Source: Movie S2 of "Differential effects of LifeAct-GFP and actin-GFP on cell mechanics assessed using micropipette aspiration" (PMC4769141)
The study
The authors label actin in living cells, mainly human mesenchymal stem cells (hMSCs), with LifeAct-GFP (an F-actin-binding peptide, delivered by adenovirus) or actin-GFP (plasmid). They test whether either label affects cell mechanics or membrane bleb formation when single cells are sucked into a glass micropipette.

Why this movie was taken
It shows one LifeAct-GFP positive cell during aspiration. The caption does not name the cell type; the text points to an undifferentiated hMSC. This is the brightfield view, so the GFP is not seen; the fluorescence view is a separate movie. Single panel. In the general protocol, trypsin-detached cells are held on a pipette of 7-8 µm inner diameter by a 50 Pa tare pressure, then a negative pressure of 0.76 kPa is applied at 0.38 kPa/s. Images are taken every 2 s over 3 min; no clock is printed, and playback speed is not stated. Scale bar 10 µm according to the caption, but not evident in the frames supplied.

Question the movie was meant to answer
How do the cell's shape and its leading edge inside the pipette change over time under suction, and does the membrane form blebs?

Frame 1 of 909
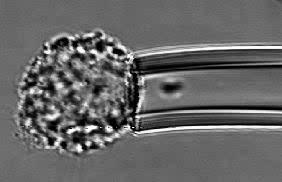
This cell, probably an undifferentiated hMSC, has lost its adhesions and stress fibres to trypsin and pulled into a ball, so its shape now rests mainly on the actomyosin cortex, a thin contractile actin network tied to the plasma membrane by linker proteins such as ezrin. The cortex holds tension against the pressurised, viscoelastic cytoplasm and nucleus. Suction loads that shell over a small patch: if cortex and membrane stay attached, the cell should creep into the pipette as one body; if the membrane tears from the cortex or the cortex ruptures, cytosol can inflate a smooth, initially actin-poor bleb. LifeAct binds the very filaments under load, hence the concern that it alters either response.

At present the cell is held but barely deformed. It is nearly round and close to three times as wide as the pipette bore, roughly 20 µm, and it closes the mouth with only a shallow convex edge just inside, consistent with the small tare pressure. Its knobbly outline suggests membrane stored in folds and small protrusions, as is common in detached cells, a reserve that could feed later extension. The granular interior is probably organelles and vesicles; no nucleus can be outlined, and no bleb is evident in the pipette.

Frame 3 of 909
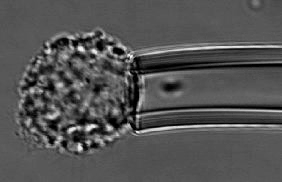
The cell has not visibly yielded: its leading edge is still a shallow cap just inside the pipette mouth, and the rounded body and knobbly margin keep their form. At this load, tension in the cortex and membrane is probably enough to balance the suction across the small patch at the mouth. The frames cannot show whether the pressure has already begun to rise from the tare, and the interval is probably very short, so this stillness does not yet measure how stiff the cell is or how fast it creeps.

No bleb has formed. The dark body further along the bore is separate from the cell edge and stays in place, so it is not a detached piece of advancing membrane. The slightly softer granular texture inside the cell goes with a change in contrast over the whole image, and is not evidence that organelles have rearranged.

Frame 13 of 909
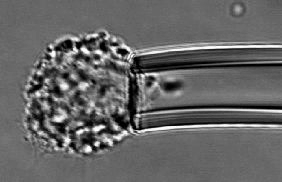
The cell has started to yield: its leading edge has moved from a shallow cap to a short tongue about 2 to 3 µm further into the bore, judged against the 7-8 µm inner diameter. The advance probably means the suction has risen above the tare, so the cortex at the mouth is now being stretched and bent inward, though the pressure is not shown.

The whole body takes part. Its far side and the granules behind the mouth have all moved about 1.1 µm toward the pipette within one recorded image, one flank somewhat further than the other, so the body is drawn in and turned slightly rather than visibly compressed along its length. The part nearest the mouth is probably what now fills the tongue.

The tongue has an uneven front and holds granular material, which favours cell contents entering together over a smooth, clear bleb. The companion LifeAct view of this cell agrees: the thick actin cortex has advanced about 2 µm and still lies close behind the front. The separate dark body ahead has not moved.

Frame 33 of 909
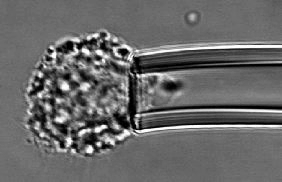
The cell is now inflating its first bleb. Its edge has advanced roughly another 3 µm as a clear, smooth-fronted protrusion, while granules stay mainly near the mouth. In the companion LifeAct view of this cell the thick actin cortex gains less than 1 µm over the same time, and a dim dome without an actin rim appears ahead of it at about 4 s and grows. Membrane has therefore separated from the cortex, and cytosol has moved ahead of the organelles, which the cytoskeletal mesh would hold back. In other undifferentiated hMSCs about 0.15 kPa was enough to detach membrane from cortex (PMC4255193), well below the load this protocol ends at, so an early bleb is expected. Whether linkers peeled or the cortex opened at a small gap is not resolved, although the cortex looks continuous in that optical section.

The body barely responds: its far side and large granules shift only a few tenths of a micrometre toward the pipette, enough for a cell this size to supply the small volume drawn in. The front now overlaps the dark body without displacing it, which suggests that body sits at another depth, perhaps on the glass.

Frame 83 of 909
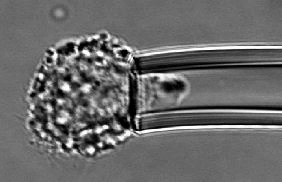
The first bleb passes from fast to slow expansion. Its leading edge gains only about 1 to 1.5 µm over about 10 s, against roughly 3 µm in a shorter interval before, and it edges forward without a sudden jump. The 2 s pressure ramp would by now be over, so the load is probably steady. The companion LifeAct view shows the original cortex almost fixed, about 2 to 3 µm inside the mouth, while the dim lumen ahead of it lengthens and still has no clear actin rim. So the slowing belongs to the bleb and not to creep of a stretched cortex: available membrane may be running short, its tension rising, or the pressure driving cytosol in may be easing.

The protrusion keeps a smooth, rounded front, now more sharply outlined, and most granules still lag near the mouth, held behind the old cortex. No second bulge or retraction appears.

The body yields slightly, its far side and larger granules moving about 0.2 to 0.3 µm toward the pipette. The dark body now lies within the protrusion's outline but has hardly advanced, so its depth remains uncertain.

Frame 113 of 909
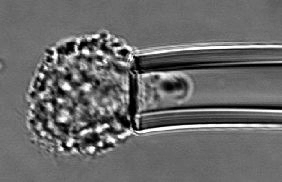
The first bleb has nearly stopped expanding as actin begins to line its membrane. Its tip gains only about 0.6 µm, while the flank that lagged behind fills in by roughly 1 µm, mostly at the start, and the slanted front becomes an even, rounded cap. Images are held for ten frames, so this is about 6 s and the tip speed about 0.1 µm/s. In the companion LifeAct view the dome's margin, until now no brighter than its lumen, brightens to nearly twice the lumen during these seconds, some 13 to 19 s after the bleb appeared. That timing fits other blebs, where growth stops after roughly 10-30 s and a cortex re-forms inside (PMC4632591). New cortex is probably helping to stop the bleb, although membrane tension could stop it first and the actin follow.

The even cap is the shape a bleb tends toward as its membrane tension evens out. Most granules stay near the mouth, and the rest of the cell barely shifts, so little volume is entering. The dark body keeps its place as the front pulls ahead of it, which favours something stuck to the glass or held at another depth over an organelle carried by the flow.

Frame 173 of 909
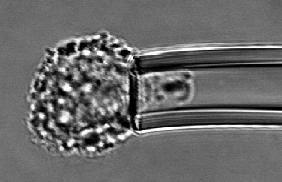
The first bleb has nearly stopped at its tip, but the cell front gives way at one corner beside it. The tip gains no more than about 0.2 to 0.4 µm in roughly 12 s. Meanwhile a small bump rises on the flank beside one glass wall and, within about one or two recorded images, swells to fill the gap between the rounded cap and the wall. It then holds, so the front is squarer.

Such abrupt, local expansion beside a stalled tip is that of a small second bleb. In the companion LifeAct view, dim cytosol spreads along this wall outside the actin-lined flank of the first bleb, whose rim is now about twice as bright as its lumen. Membrane has probably lifted off the new cortex along that side, or cytosol has run between cortex and wall from nearer the mouth.

A dark spot appears in that corner only at the end, perhaps a granule arriving after the membrane. The cell body shifts at most a tenth or two of a micrometre, as expected for so small a volume.

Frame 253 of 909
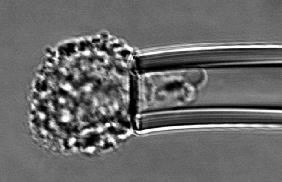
The cell has formed a distinct further bleb from the corner that gave way earlier. A clear, smooth dome about 4 µm wide swells roughly 2 µm past the old front within one or two recorded images, gains perhaps 0.5 µm more, then holds for about 10 s. The neighbouring cap stays put meanwhile, so the membrane has yielded locally, probably by peeling from the cortex or ballooning through a gap, with cytosol filling it and granules excluded. The earlier dark spot was probably the emerging bleb's interior rather than a granule, since it gives way to this evenly grey lumen.

The companion LifeAct view shows an actin rim gathering around this corner bleb within about 8-10 s of its swelling. That probably helps to hold it, with available membrane running short as another possible brake. It does not retract, and suction continues to oppose recoil. At the very end, a faint edge appears about 1 µm ahead of the old cap, whose margin turns beaded. Membrane may be lifting there too, leaving cortex or granules behind. The body shifts only a few tenths of a micrometre.

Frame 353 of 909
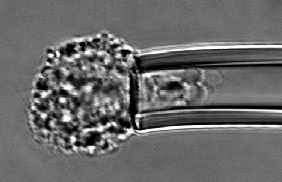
The cell keeps advancing by successive local blebs. Over about 6 s the cap beside the corner bleb gives rise to a new dome that swells roughly 2 µm until level with it, then stalls, leaving a clear lumen ahead of the old granular margin. This supports the earlier suspicion that membrane was lifting there: the companion LifeAct view shows the first bleb's actin rim staying behind, with a dim new compartment ahead of it.

The corner bleb meanwhile settles back about 0.5 µm, so it no longer simply holds. It now has a distinct actin rim, so new actomyosin may be pulling it back, although pressure relieved by the new bleb could also contribute.

A fainter contour then appears ahead of the new bleb and creeps outward by about 1 µm. By the end a faint dome sits some 3 µm beyond the corner bleb. Both look like secondary blebs, with membrane peeling from freshly built cortex that stays visible behind, and LifeAct is weak and without a clear rim ahead of those older rims. Their low contrast may also mean they lie partly out of focus. The cell body moves only about 0.1 µm, so advance is now mostly local.

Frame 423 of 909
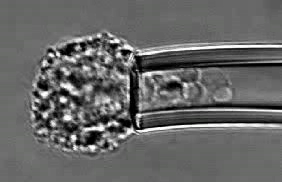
The cell now carries its leading edge on secondary blebs, while the older bleb margins stay behind as scalloped lines and settle back about 0.5 µm. The faint dome gains only about 1.5 µm in length over roughly 14 s but spreads sideways, from less than half the bore to nearly its full width. Membrane is probably peeling along the edges of the dome, or neighbouring blebs are merging, as cytosol fills the space. Granules stay mostly behind.

The retreating margins fit newly built actomyosin contracting where the first blebs formed, with membrane detached ahead of it. Brightfield cannot confirm actin there, and pressure relieved by the new dome could also let them recoil.

Late on, a round, sharply rimmed structure appears beside one glass wall and grows from about 1 to 2.5-3 µm across at the front. It is probably another bleb seen partly overlapping the dome; an internal vacuole is possible. The cell body barely moves, so little volume is entering.

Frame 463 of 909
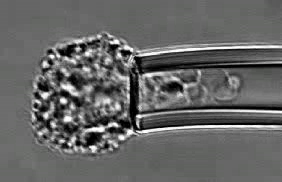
The cell keeps extending bleb upon bleb, each one smaller and closer to the tip. The round structure at the front expands from about 3 to 4 µm across, mostly within one recorded image, and carries the edge roughly 1 µm beyond the dome before holding for a few seconds. Because it now forms the leading edge, a bleb is more likely than the internal vacuole I had allowed for.

A bright point then appears where this bleb meets the dome, and there a new ring about 2 µm wide swells out, taking the tip perhaps another 0.5 µm forward. That seam is probably a weak spot where attachment to the cortex is incomplete, or where folded membrane is stored. A small vesicle pinching off could look similar, but the ring stays in contact with the bleb.

The older scalloped margins have stopped settling back, perhaps because recoil now balances suction. The cell body barely shifts, so these changes still draw on little volume.

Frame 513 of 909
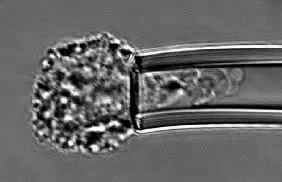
The cell's older blebs are being crumpled on one side behind an almost unchanged tip. The smooth margin beside one glass wall, and the scalloped line behind it, blur and break up within about two or three recorded images. Granular texture then fills that lumen and reaches roughly 1.5 µm past the former edge, where it stalls behind a bright, ragged front. Organelle-rich cytoplasm may be following the membrane forward. In the companion LifeAct view, however, the actin walls of these chambers persist: the ring on that side becomes narrower and skewed, and its edge along the wall draws back about 1 µm. Contraction and folding of a cortex-lined bleb therefore fit better than wholesale rupture of its cortex, though a local tear or granules passing at another depth is not excluded. The margin of the corner bleb, beside the opposite wall, stays intact, so the change is local.

At the tip, the small ring broadens to about 3 µm and shifts against that opposite wall, gaining only around 0.5 µm. The larger round bleb beside it narrows, perhaps because cytosol redistributes between connected blebs or new cortex draws it in. The body shifts about 0.1 µm, so these changes are mostly internal rearrangement rather than fresh entry.

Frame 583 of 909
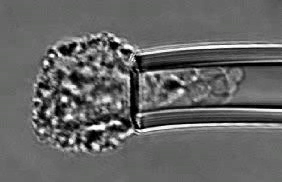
The cell is widening its blebbed front rather than lengthening it. Over roughly 14 s the tip makes no lasting gain, but the membrane beside the small tip bleb bulges about 1 to 1.5 µm sideways, toward the wall that the front had not reached. Most of this comes in one step midway, leaving a blunter front. In the companion LifeAct view dim cytosol enters this side at the same step, ahead of the actin-lined chambers, as in a new bleb. Membrane is probably peeling along the flank, where curvature and cortical attachment may offer least resistance.

A rounded contour about 3.5 µm across becomes clearer inside the newly expanded outline. It matches an actin-lined ring of about that size in the companion view, which makes it the cortex of an earlier bleb, left behind when membrane lifted off it, and argues against a vacuole.

The ragged granular front pulls back about 0.5 µm and loses some contrast. Contraction of the crumpled, actin-lined chamber could draw it back; elastic recoil or a small focus change is also possible. The cell body stays nearly still.

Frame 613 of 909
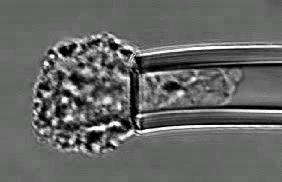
The cell's blebbed front becomes one broad projection that nearly fills the bore, with almost no gain at the tip. Over three recorded images, about 6 s, the ragged granular front fades first. The rounded contour ahead of it then loses its outline, and grey, finely mottled texture covers the lumen on that side. In the last step the lagging corner swells by roughly 0.5 to 1 µm to the glass wall, squaring the front.

The chambers behind this front have not merged, however. In the companion LifeAct view the ring that matches the rounded contour keeps its actin wall and its size, and the neighbouring compartments stay separate, so the contour probably faded by tilting or moving out of focus and not because its cortex ruptured. Meanwhile the dim signal on the side of the lagging corner keeps rising, so actin-poor cytosol is filling membrane that has lifted ahead of the older cortex there.

The small tip bleb persists as well. The body stays nearly still, as expected for so small a gain in volume.

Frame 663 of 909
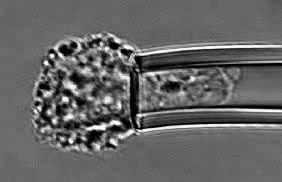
The cell has paused at its tip but not everywhere along its front. The tip makes no gain over about 10 s and settles back about 0.4 µm. The suction is presumably unchanged, so resistance there has probably caught up with it, through tension in the stretched membrane, new cortex assembling beneath it, or both.

The broad front keeps a continuous, curved margin across the bore, and the small tip bleb persists as a distinct chamber beyond it, neither expanding nor being reabsorbed. Beside the opposite wall, however, faint texture appears just ahead of the recently filled corner. Too weak here to outline an edge, it matches a dim bleb in the companion LifeAct view that pushes about 2 µm past the broad margin within roughly 6 s. That bleb probably lies at another depth, so this focus hardly shows it. The broad margin is then an older, cortex-lined edge from which membrane has lifted on that side.

Behind the margin, the cytoplasm keeps rearranging. The dark spot in the recently filled corner fades, and granules nearer the mouth regroup around a vague rounded outline, perhaps a vesicle or a chance arrangement. Movement through focus could contribute. The body barely shifts.

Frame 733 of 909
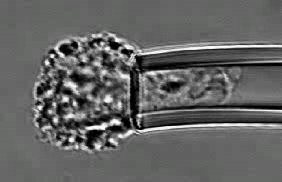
The cell holds its stalled tip for roughly another 14 s: neither the tip bleb nor the broad margin behind it gains measurable length. Together with the previous pause, this makes a local balance between suction and tension in membrane and cortex more convincing. The tip bleb stays a separate chamber of nearly the same size, so it is neither inflating nor being retracted. The margin at its base also persists, as expected if cortex has been retained or rebuilt there.

Behind that margin, the interior still changes. The vague rounded outline opens on one side, and its dark material becomes a crooked chain reaching toward the front, which weakens my suggestion of a vesicle. The chain runs among actin-lined partitions that the companion LifeAct view shows between old blebs, so folded bleb walls or organelles squeezed along them are more likely; drift through focus could contribute.

Faint texture still lies just ahead of the broad margin beside the wall opposite the tip bleb, without a clear edge in this focus. The companion view shows the dim bleb there gaining up to about 1 µm early on and then holding level with the tip bleb, while its signal rises. The body shifts about 0.1 µm.

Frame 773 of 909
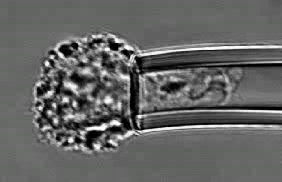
The cell still holds its blebbed front against the suction for about another 8 s. The tip gains no more than about 0.3 µm, and the broad margin behind it stays in place, so creep is now nearly balanced by tension in membrane and cortex. The tip bleb remains a separate chamber of similar size, with a clearer rim.

A faint sloping contour now shows better between this bleb and the broad margin, up to about 1 µm ahead of it. It was already hinted at earlier, so the outer membrane was probably already there, with the broad margin as cortex left behind it. Slightly better focus could explain why it is clearer.

Behind the margin, the crooked dark chain becomes a more continuous, curved line reaching the margin. That favours a folded remnant of old cortex or bleb wall over scattered organelles, though brightfield cannot identify actin in it. The body stays nearly still, so little new volume is entering.

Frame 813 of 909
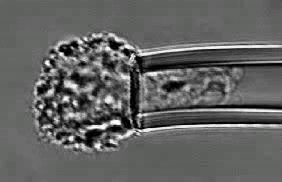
The cell still holds its front against the suction while the dark line behind it loses its rear part. Over about 8 s the tip bleb gains no measurable length and stays a separate chamber. Meanwhile the rear loop of the curved line breaks up step by step, leaving a short arch against the broad margin, and finely granular cytoplasm occupies the space where it lay. This need not mean that a strip of old cortex is falling apart: in the companion LifeAct view the actin-lined chambers in this region keep their walls, as bright as before. A fold tilting out of focus, or organelles moving away from between the chambers, fits better.

The broad margin becomes patchier by the end, and in the last recorded image a faint rounded contour shows ahead of it on the side away from the tip bleb, perhaps 1.5 to 2 µm out. The companion view already has a dim bleb filling that place, unchanged in length over this interval, so this is most likely its outer membrane coming into view and not a new bleb. The body barely moves, so little new volume is entering.

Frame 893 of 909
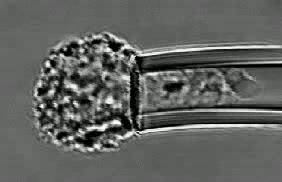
The cell's stalled front has failed at the tip bleb, which inflates again over about 16 s. The bleb grows from roughly 2.5 to 5 µm across, spreads from one glass wall toward mid-bore, and carries the tip about 3 µm forward. The earlier balance was therefore temporary: under sustained load, membrane probably peeled further from its cortex, or a weak spot yielded, and cytosol filled the clear lumen. The companion LifeAct view shows only faint signal without a rim in this new lumen, as expected for a fresh, actin-poor bleb. A small rounded structure left inside near the wall may be the old bleb's rim.

At the end, the bright rim opens at the front and a fainter, smooth dome extends up to 1 µm beyond it. Membrane may be ballooning through a gap in newly built cortex; a focus change or membrane rupture is less likely but not excluded.

The broad margin meanwhile settles back about 0.5 µm, perhaps as pressure eases or cortex contracts. The rounded contour ahead of it fades here, but the companion view still shows that bleb, no longer and now with a brighter actin rim, so it has stabilised and only left this focus. The yielding is confined to the tip bleb, and the body barely moves.

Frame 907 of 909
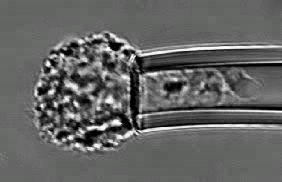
The cell is still yielding at the tip bleb as the movie ends, though only one new recorded image, about 2 s, separates these views. The bright rim along the bleb's wall-side flank now continues as a thin, straighter line toward the tip, and the rounded dome becomes more pointed, gaining at most about 0.5 µm. This supports the dome being part of the same bleb, with membrane probably drawn forward along that flank as cytosol follows. Its foremost edge is very faint, so a small focus shift could account for part of the change.

The grey lumen persists and the cell body does not shrink, which argues against a large rupture, though a small leak would be missed. The broad margin and the remnants behind it hold, so the yielding stays local. The cell therefore ends with its front still blebbed, neither fully retracted nor clearly at equilibrium; this view cannot show whether actin has refilled those blebs.

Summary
Times assume 0.2 s per frame (images held for ten frames, taken every 2 s). Actin statements come from the companion LifeAct view of this cell. As suction probably rose, the trypsin-rounded cell and its cortex moved in together by about 1-2 µm (frame 13, about 2 s). From frame 23 (about 4 s) membrane left the cortex as a first bleb, which reached about 10 µm by frame 113 (about 22 s) while the old cortex stayed near the mouth. An actin rim then lined that bleb and its tip stalled. The front yielded beside it, a corner bleb swelled (frames 173-253, to about 50 s), and further blebs carried the tip to roughly 19-20 µm by frame 463 (about 92 s). Older chambers then deformed and the front widened to the walls (frames 463-613, to about 122 s). The tip held until frame 813 (about 162 s), although another bleb advanced beside the opposite wall from about frame 633 to 677. The tip bleb re-inflated to roughly 22-24 µm by the end. The far side of the body moved in about 1.6 µm by frame 113 and only about 1 µm more afterwards.

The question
Largely answered for this cell. It stays rounded outside while its projection lengthens in a fast entry, a slowing bleb and then local steps separated by pauses (frames 1, 113, 463, 663, 907). Its front changes from one smooth cap to a lobed, compartmented edge. Blebs form, and repeatedly: the early cap is already one, since membrane gained about 3 µm while the cortex gained less than 1 µm (frames 13-33); a dome swells beside the stalled cap (173-253), later blebs build on these (353-463), and the tip bleb expands again (813-893). Actin refills the first bleb within about 13-19 s. Brightfield alone hides this, and misses the later wall-side bleb. No complete retraction is seen. Other hMSCs blebbed from about 0.15 kPa and rebuilt cortex in their blebs (PMC4255193). One unlabelled control cell in the same set forms a single large bleb instead, but single cells cannot show whether LifeAct alters blebbing or stiffness.

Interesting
First, new blebs grow on old ones whose actin rims persist (frames 113-463). Each bleb seems to rebuild cortex before membrane lifts again nearby. The succession and the rims are clear; why the new cortex holds membrane poorly is a guess, perhaps too few linkers. Image a membrane dye with LifeAct and ezrin, with and without blebbistatin.

Second, the load-bearing cortex may be handed over. Along the pipette axis the original cortex at the bleb's base fades to under half its LifeAct signal, while the first bleb's rim grows severalfold and becomes the brighter of the two (frames 77-877); cortex elsewhere on the body does not fade, although its brightest parts are near saturation. Disassembly of the old layer with assembly in the new one is likely; thinning or a shift of focal plane could contribute. Test with photoactivatable actin and confocal stacks.

Third, internal outlines dissolve in brightfield while their actin walls remain (frames 463-613, 773-813), and the tip bleb holds for about 40 s, then grows again (frames 813-893). Loss of a brightfield edge is therefore poor evidence of cortex rupture. The tip may remain a weakly attached site, or membrane may be resupplied from folds; the cause is a guess. Test by following ezrin and membrane tension there, using constitutively active ezrin, and recording pressure to exclude a suction change.

